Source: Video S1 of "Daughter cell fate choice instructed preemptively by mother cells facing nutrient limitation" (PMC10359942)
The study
The authors film individual human hTERT-RPE1 cells (untransformed, immortalized retinal pigment epithelial cells), unsynchronized in most experiments, and track them over many hours to ask how removing amino acids, glutamine or glucose affects cell cycle progression and the fate of daughter cells.

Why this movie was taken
It shows example cells stably expressing the four Fucci4 reporters, used to infer cell cycle phase. Five rows are five example cells (#1 to #5); the four columns are the same field in each channel. Red: mKO2-Cdt1(30-120), high or rising in G1, low or falling in S. Green: Clover-Geminin(1-110), low in G1, high or rising in S; its peak marks the end of G2. Cyan: mTurquoise2-SLBP(18-126); its peak marks the end of S. Purple: histone H1.0-mMaroon1, showing chromatin, including its changes in mitosis. White circles mark the central nuclear region measured for the tracked cell. The medium used for each row is not stated. Images every 15 min for 30 h (printed clock, hours:minutes); no scale bar in the frames shown.

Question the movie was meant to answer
How do the four reporters change over time in each tracked cell, and what cell cycle behaviour does each example show?

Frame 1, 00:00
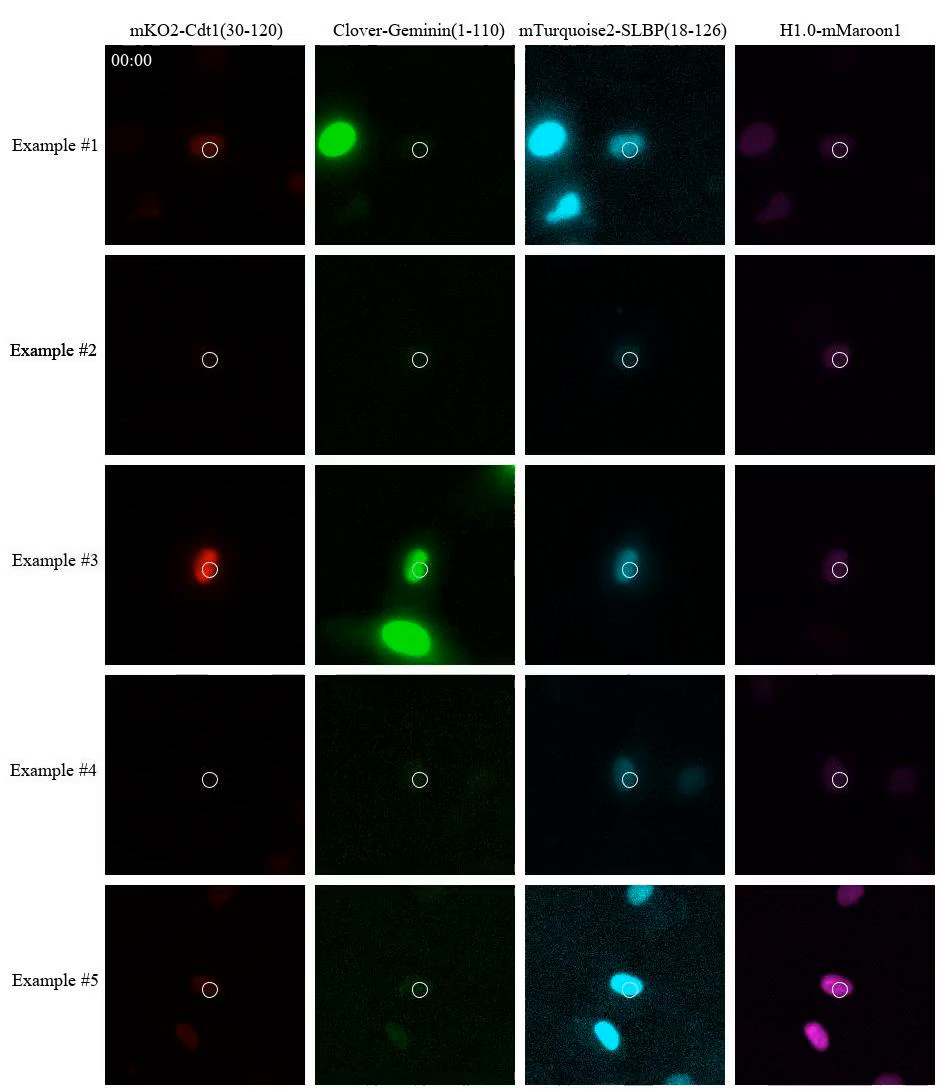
Each RPE1 cell reports its cell cycle position through regulated protein destruction. In general, SCF-Skp2 degrades the Cdt1 fragment once S phase begins, so it builds up in G1. APC/C-Cdh1 keeps Geminin low in G1 and lets it accumulate when that ligase shuts off near S entry. The SLBP fragment persists through G1 and S and is destroyed at the end of S, leaving G2 cells with Geminin but little SLBP. H1.0 follows chromatin through division. Nutrients feed the growth signalling and nucleotide synthesis needed to pass these transitions, so the experiment can show where a cell slows, stops or continues.

The tracked cells start unsynchronized. #1 and #5 look like G1 cells, with SLBP, dim Cdt1 and almost no Geminin. #3 has Cdt1, Geminin and SLBP together, the pattern expected as Cdh1 activity falls around the G1/S transition, before Cdt1 is cleared. #2 and #4 have faint SLBP and chromatin but almost no Cdt1 or Geminin, so they are probably in early G1, perhaps newly divided. A neighbour of #1, rich in Geminin and SLBP with little Cdt1, fits S phase. Expression and display scaling may differ between rows, so each cell's own changes over time will be more reliable than these single levels.

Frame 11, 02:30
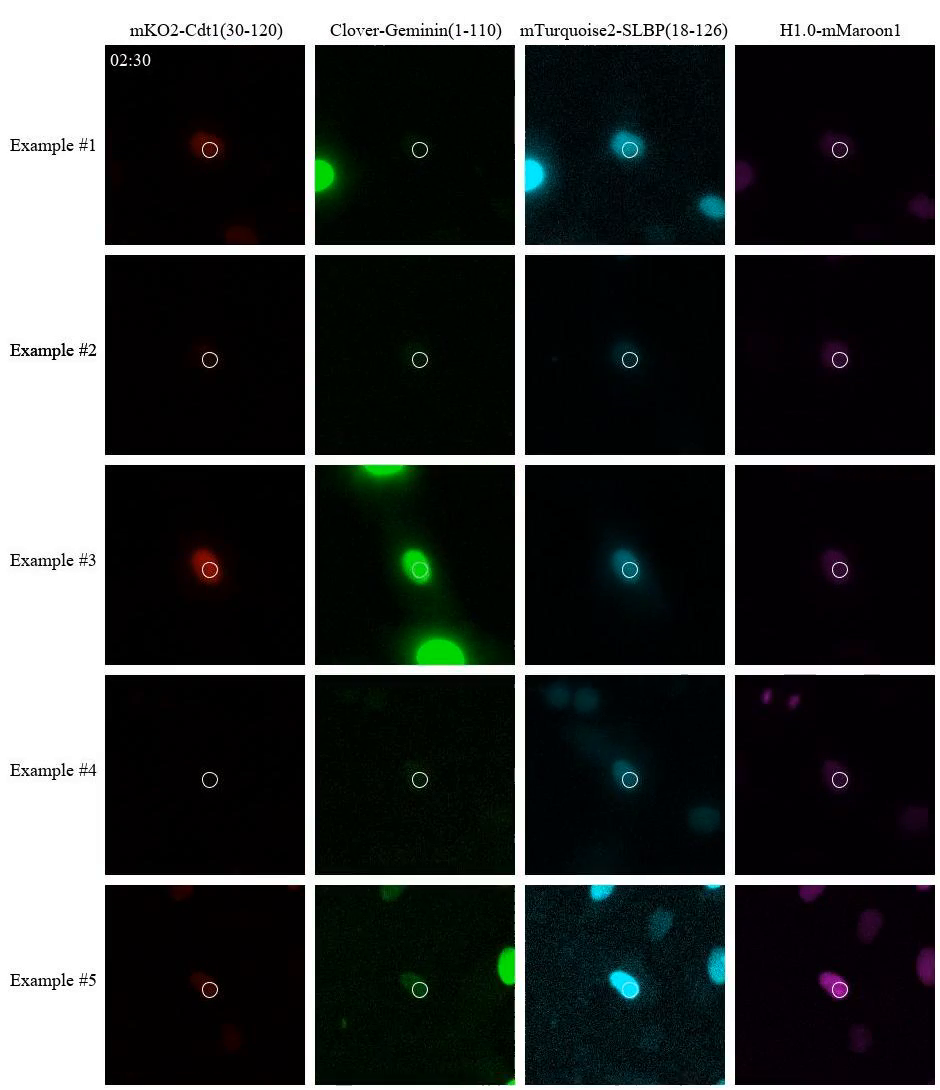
Cell #3 is probably moving into S phase. Its Cdt1 falls by roughly 40% while Geminin rises to the top of the display range, as expected if SCF-Skp2 has begun clearing Cdt1 while APC/C-Cdh1 stays off. The nucleus broadens only modestly, too little to explain that loss by dilution. SLBP is still present, so nothing yet suggests the end of S.

Cell #5 is approaching the G1/S transition. Its Cdt1 is still building up, as in late G1, but Geminin has started to climb from about 01:45 and has nearly doubled, as expected when APC/C-Cdh1 begins to shut off. Cell #1 remains in G1, with Cdt1 and SLBP but no visible Geminin. #2 and #4 still show almost no Cdt1. Early G1 remains possible, but slow reporter synthesis or weak expression could look the same.

A neighbour of #4 divides: its chromatin packs into one compact body by 02:15 and two separated masses by 02:30, while SLBP fills two round, paired bodies larger than the chromatin. This fits late anaphase or telophase. Its Geminin stays barely above background even while the chromosomes are packed together, so it expresses the reporter weakly; in this field, missing Geminin need not mean G1.

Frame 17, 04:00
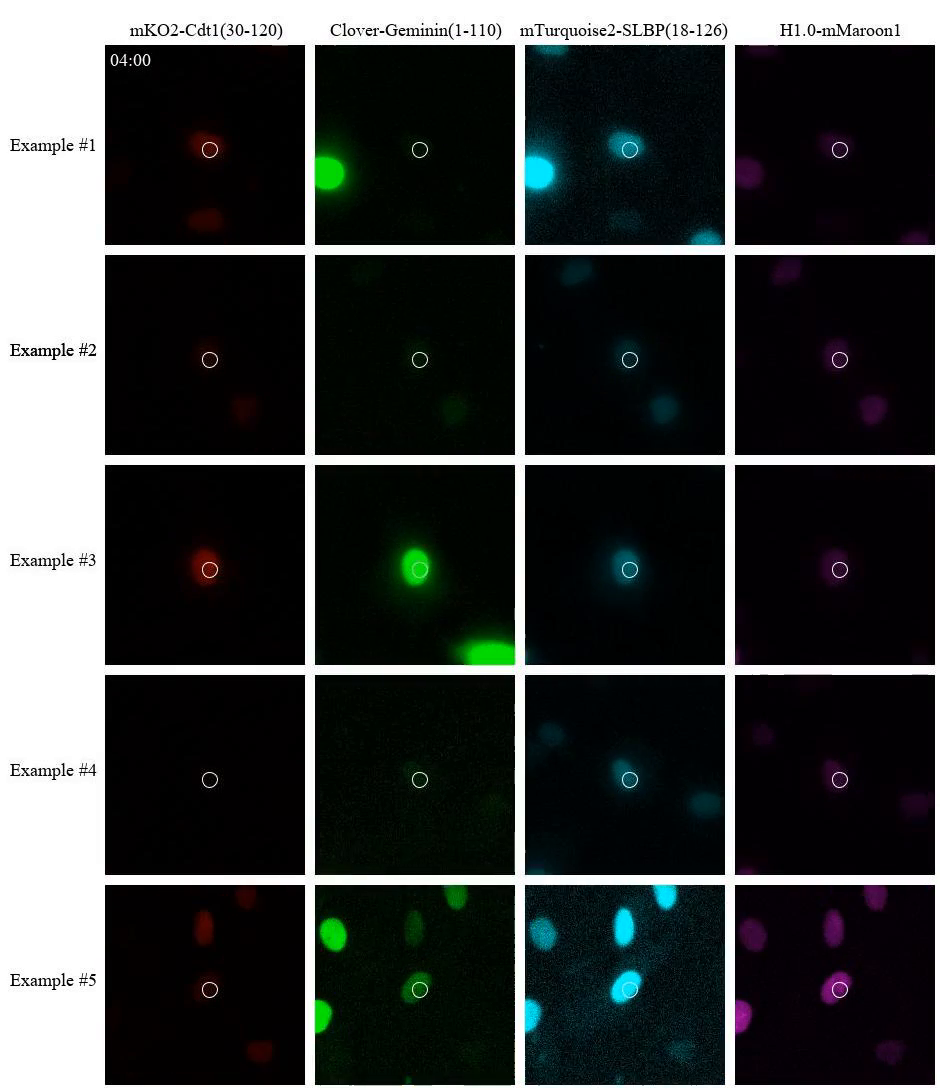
Cell #5 has now probably crossed from G1 into S phase. Its Cdt1 peaks at about 02:30 and has lost roughly half of its height by 04:00, while Geminin keeps rising, as expected when APC/C-Cdh1 shuts off and SCF-Skp2 begins degrading Cdt1. Its SLBP stays high, so S phase has not ended. A nearby cell still holds Cdt1 and SLBP with little Geminin, so the loss is specific to #5. Another neighbour, rich in Geminin with weaker SLBP and no clear Cdt1, may be in late S or near G2.

Cell #3 follows the same path more slowly: Cdt1 dims but persists, while Geminin stays at the top of the display range, where further increases would be hidden. Cell #1 stays in G1, still without Geminin.

#2 builds up a little Cdt1, still very faint. A neighbour of #2 shows more Cdt1, so display scaling alone does not explain #2's low level. #4 has none, and its neighbours lack visible Cdt1 too, so its phase remains uncertain.

The dividing neighbour's chromatin loses its compact, bright form within about half an hour, consistent with mitotic exit.

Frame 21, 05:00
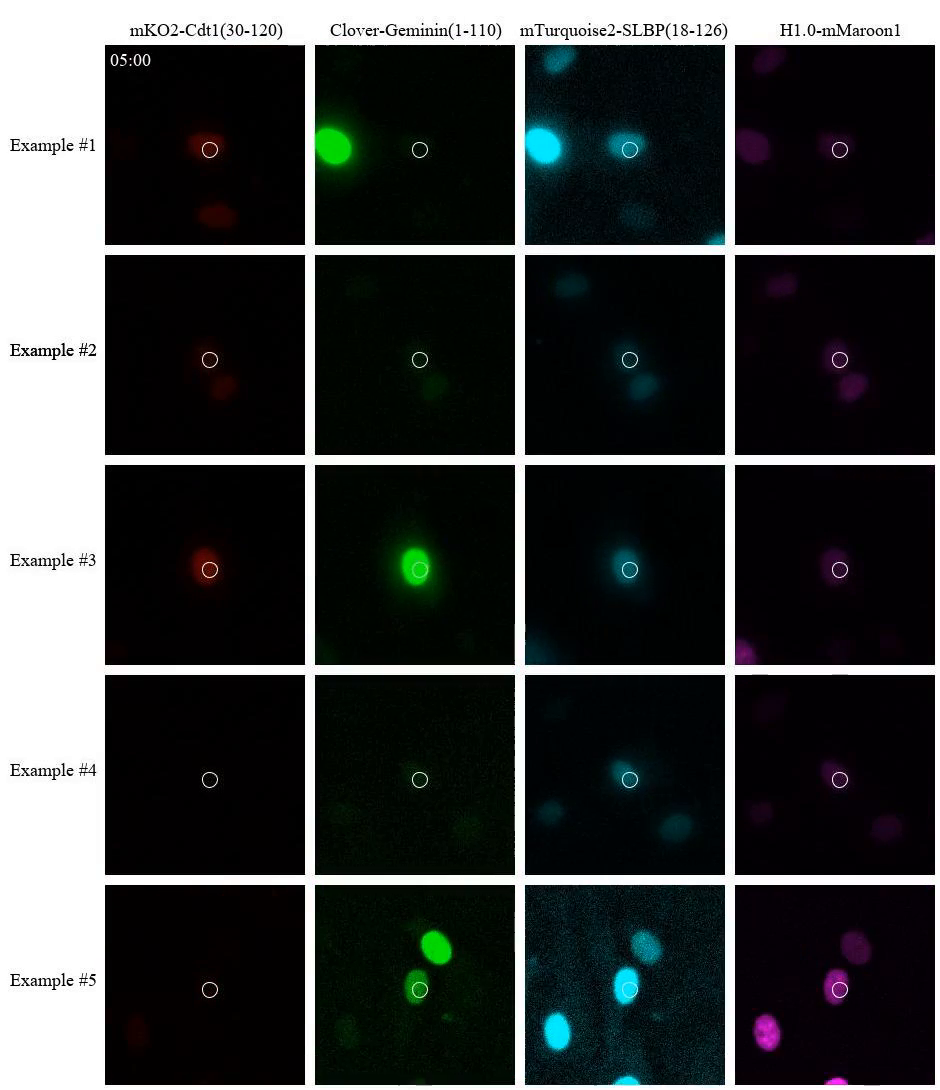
A neighbour of #3 is probably leaving mitosis, showing Geminin destruction at full speed. This cell has carried intense Geminin over a large area since the start of the recording, so its size alone does not show rounding. Between 04:15 and 04:30 the signal drops sharply and becomes diffuse, and it is almost gone by 05:00, while a small, brighter chromatin body stays in view nearby. In general, APC/C switches on at anaphase and degrades Geminin within tens of minutes. Two very faint chromatin signals there at 05:00 could be daughters, but the cell sits at the edge of the field, so movement out of view could contribute.

Cell #5 continues into S phase: its Cdt1 falls to near background, Geminin rises by nearly half and SLBP stays strong, so replication is probably under way. Its Geminin-rich neighbour keeps weaker SLBP as it moves past, still fitting late S or near G2.

Cell #3 holds high Geminin with residual Cdt1, so Cdt1 clearance remains slow and incomplete. #1 remains in G1, #2 slowly gains faint Cdt1, and #4 shows no clear transition.

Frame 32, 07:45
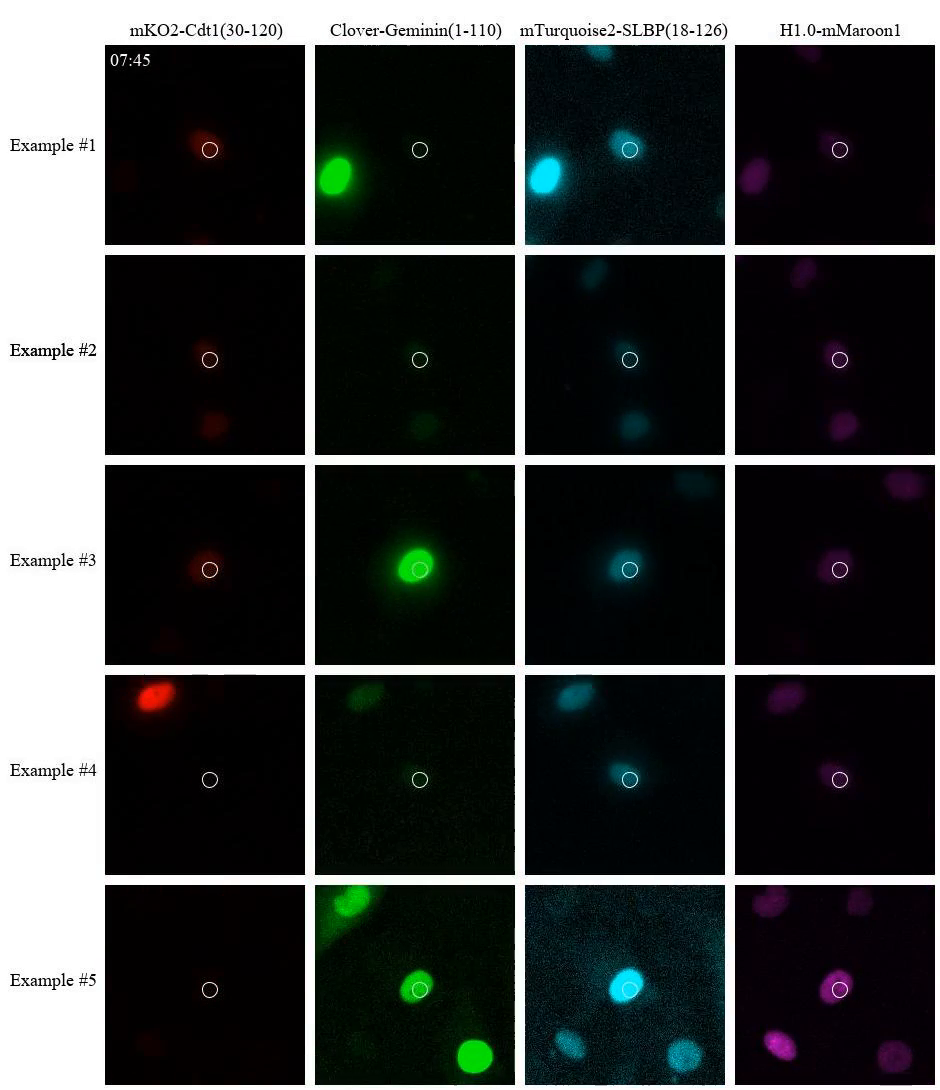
Cell #5 is progressing through S phase: Geminin keeps accumulating and Cdt1 stays absent, so APC/C-Cdh1 remains off. SLBP is still strong, so replication has probably not finished, and the nucleus enlarges, as expected when chromatin and protein content grow. A neighbour newly arrived in its field has abundant Geminin, partly spread into the cytoplasm, but almost no SLBP. This fits G2, after SLBP destruction.

Cell #3 follows more slowly. Cdt1 has fallen to about a third of its starting total but lingers, while Geminin stays high and SLBP persists, which still fits S phase.

Cell #1 remains in G1 after nearly eight hours, with Cdt1, SLBP and no visible Geminin; a pause is possible, but so is a long normal G1.

#2 is building up Cdt1: from almost none, its signal has more than doubled since the start, without Geminin. This fits a cell that was in early G1 at the outset and has stayed before S. #4 gains no Cdt1. A Cdt1-rich cell entering #4's field rules out display scaling as the sole reason. Weak reporter expression or a prolonged G0/G1-like state could both explain it.

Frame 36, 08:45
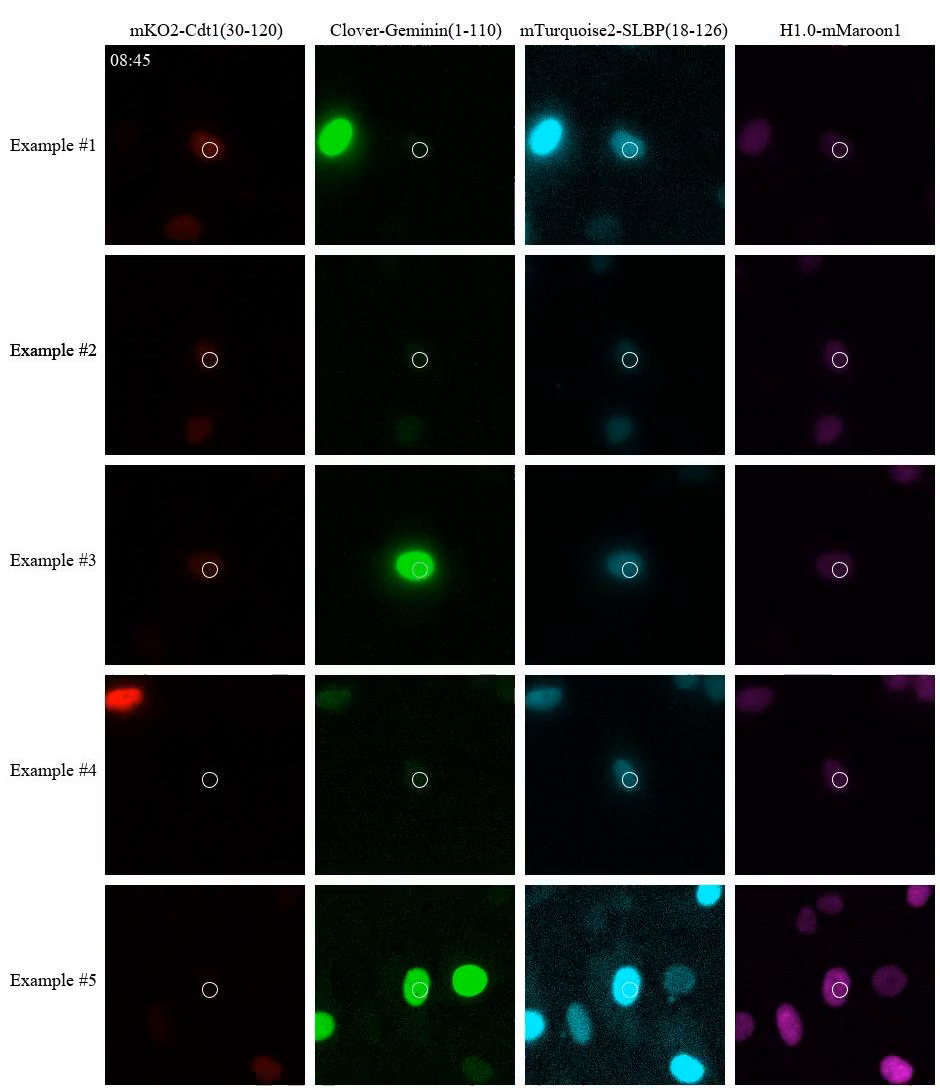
A neighbour of #5 completes chromosome segregation, confirming the G2 reading of this Geminin-rich, SLBP-poor cell. The Geminin already spreading into its cytoplasm at 07:45 probably marked late G2 or mitotic entry. By 08:00 Geminin fills a large rounded cell around a compact chromatin plate, as expected at metaphase. At 08:15 the chromatin forms two separated masses, with Geminin still in both daughter cells. By 08:30 Geminin is essentially gone while both chromatin masses stay in view, so destruction, probably through APC/C, explains the loss better than movement out of focus. By 08:45 the daughters have larger, less compact nuclei, with no Geminin and little SLBP or Cdt1.

The other Geminin-rich neighbour of #5 loses SLBP while keeping Geminin, so it is probably passing from late S into G2. #5 itself retains strong SLBP and fits ongoing S phase.

#3's Cdt1 and SLBP dim slightly as its nucleus broadens, so dilution may contribute, and an end to S is not yet clear. #1, #2 and #4 show no transition.

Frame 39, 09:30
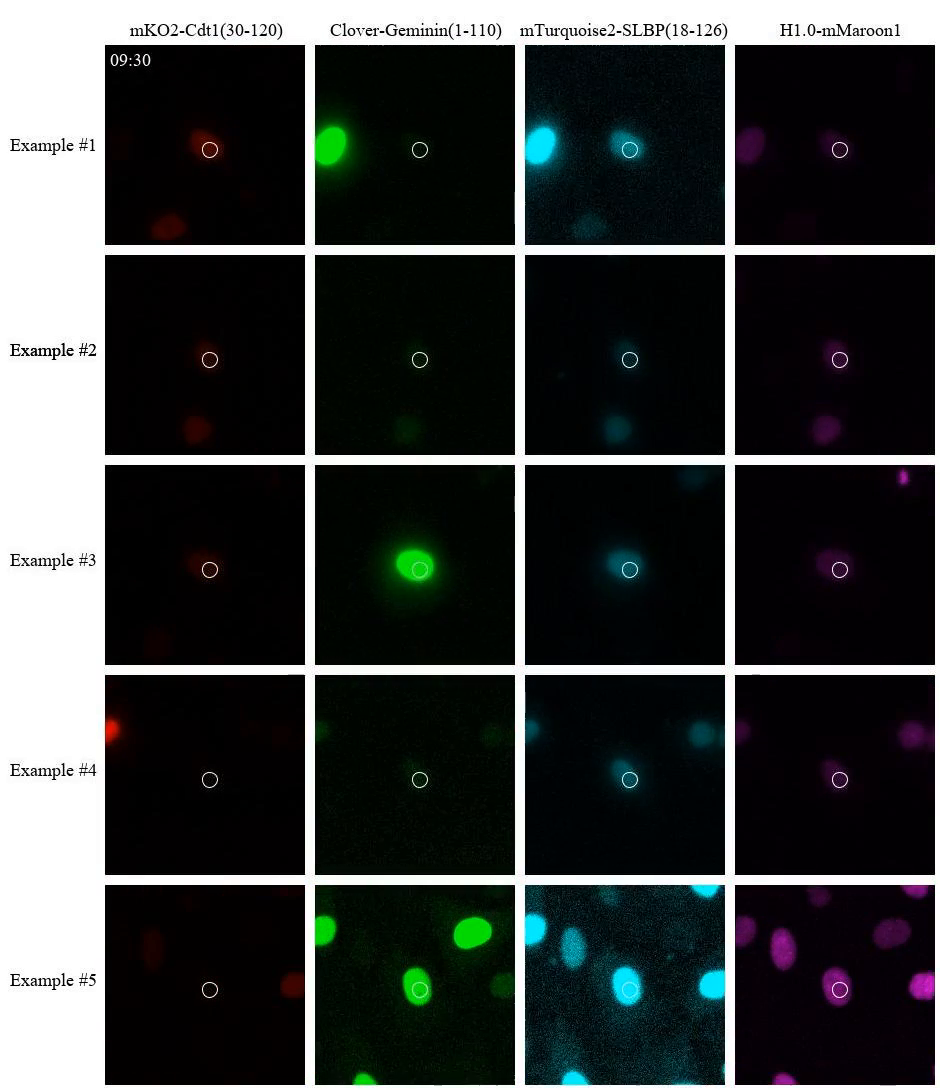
A neighbour of #3 probably enters mitosis. Its faint interphase chromatin becomes brighter and irregular by 09:00, then packs into a narrow, compact body by 09:30, as condensin and other factors compact the chromosomes and the spindle aligns them. Weak SLBP fills a broader area than the chromatin, which suits a rounded cell without a nuclear envelope. Geminin is barely visible, unexpected before anaphase. Weak reporter expression could explain this, as in the Geminin-poor cell that divided beside #4, but so could chromatin collapse in a dying cell; separating daughters would settle it.

The Geminin-rich neighbour of #5 finishes losing SLBP while keeping Geminin and visible chromatin. Its SLBP held steady for hours, then lost about three quarters between roughly 08:00 and 09:30. This selective destruction within about an hour and a half strengthens its S-to-G2 reading. #5 itself keeps strong SLBP beside high Geminin, but both are near the top of the display range, so a small early fall could be hidden.

#3 holds its levels, so its slight earlier SLBP dimming did not begin a rapid loss. #1, #2 and #4 remain without a transition.

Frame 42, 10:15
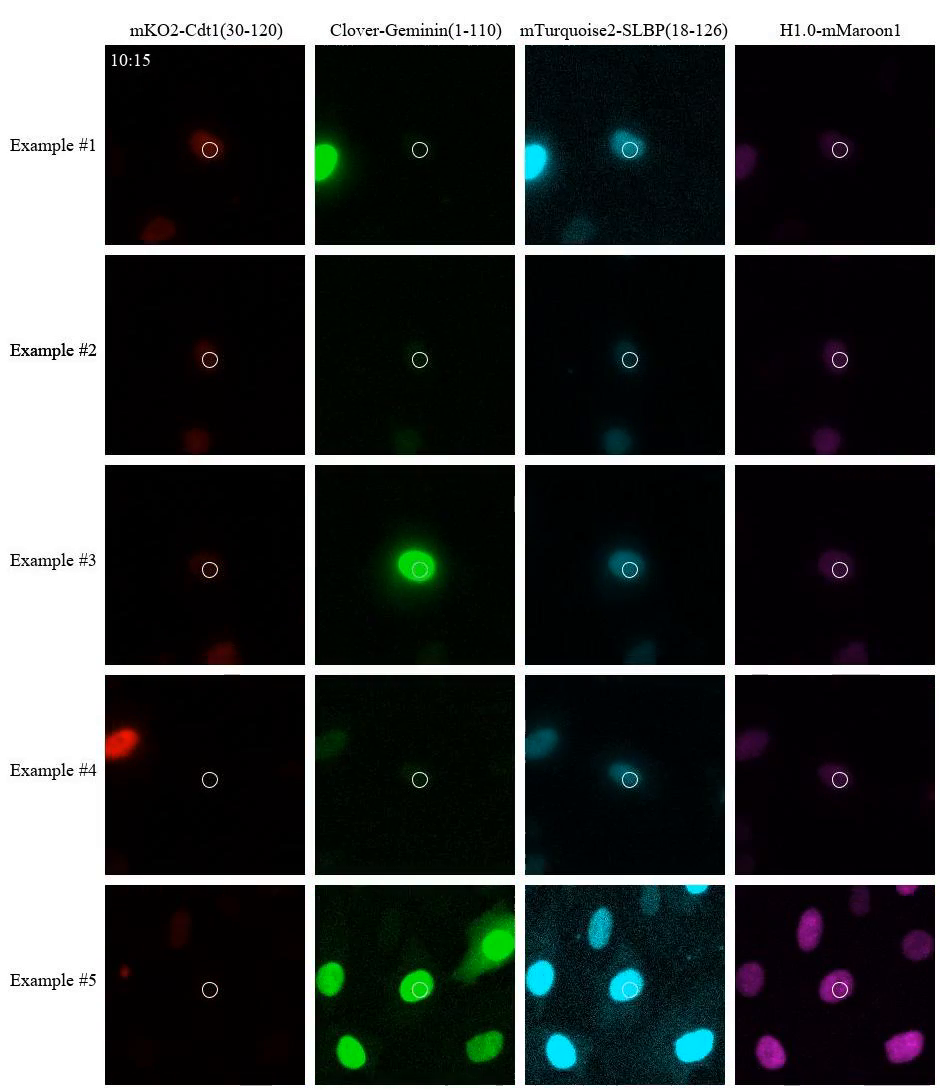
The Geminin-rich, SLBP-poor neighbour of #5 is probably leaving G2 for mitosis. Its Geminin stays in the nucleus through 10:00, then by 10:15 also fills a tapering cytoplasm. A leak this abrupt suggests that nuclear transport is changing or the envelope is starting to open, probably as cyclin B-CDK1 activity rises. The cell still looks spread and its chromatin is not clearly condensed, so this looks like late G2 or prophase, before full rounding. Geminin remains abundant, so the APC/C has not yet destroyed it. The earlier dividing neighbour showed the same spread shortly before metaphase.

#5 itself keeps Geminin and strong SLBP in its nucleus, consistent with continuing S phase.

The condensed neighbour of #3 has slightly larger, dimmer chromatin at 09:45 and is out of view by 10:00, so mitosis versus death stays unresolved. #3 retains Geminin and SLBP, with only faint Cdt1. #1, #2 and #4 show no transition.

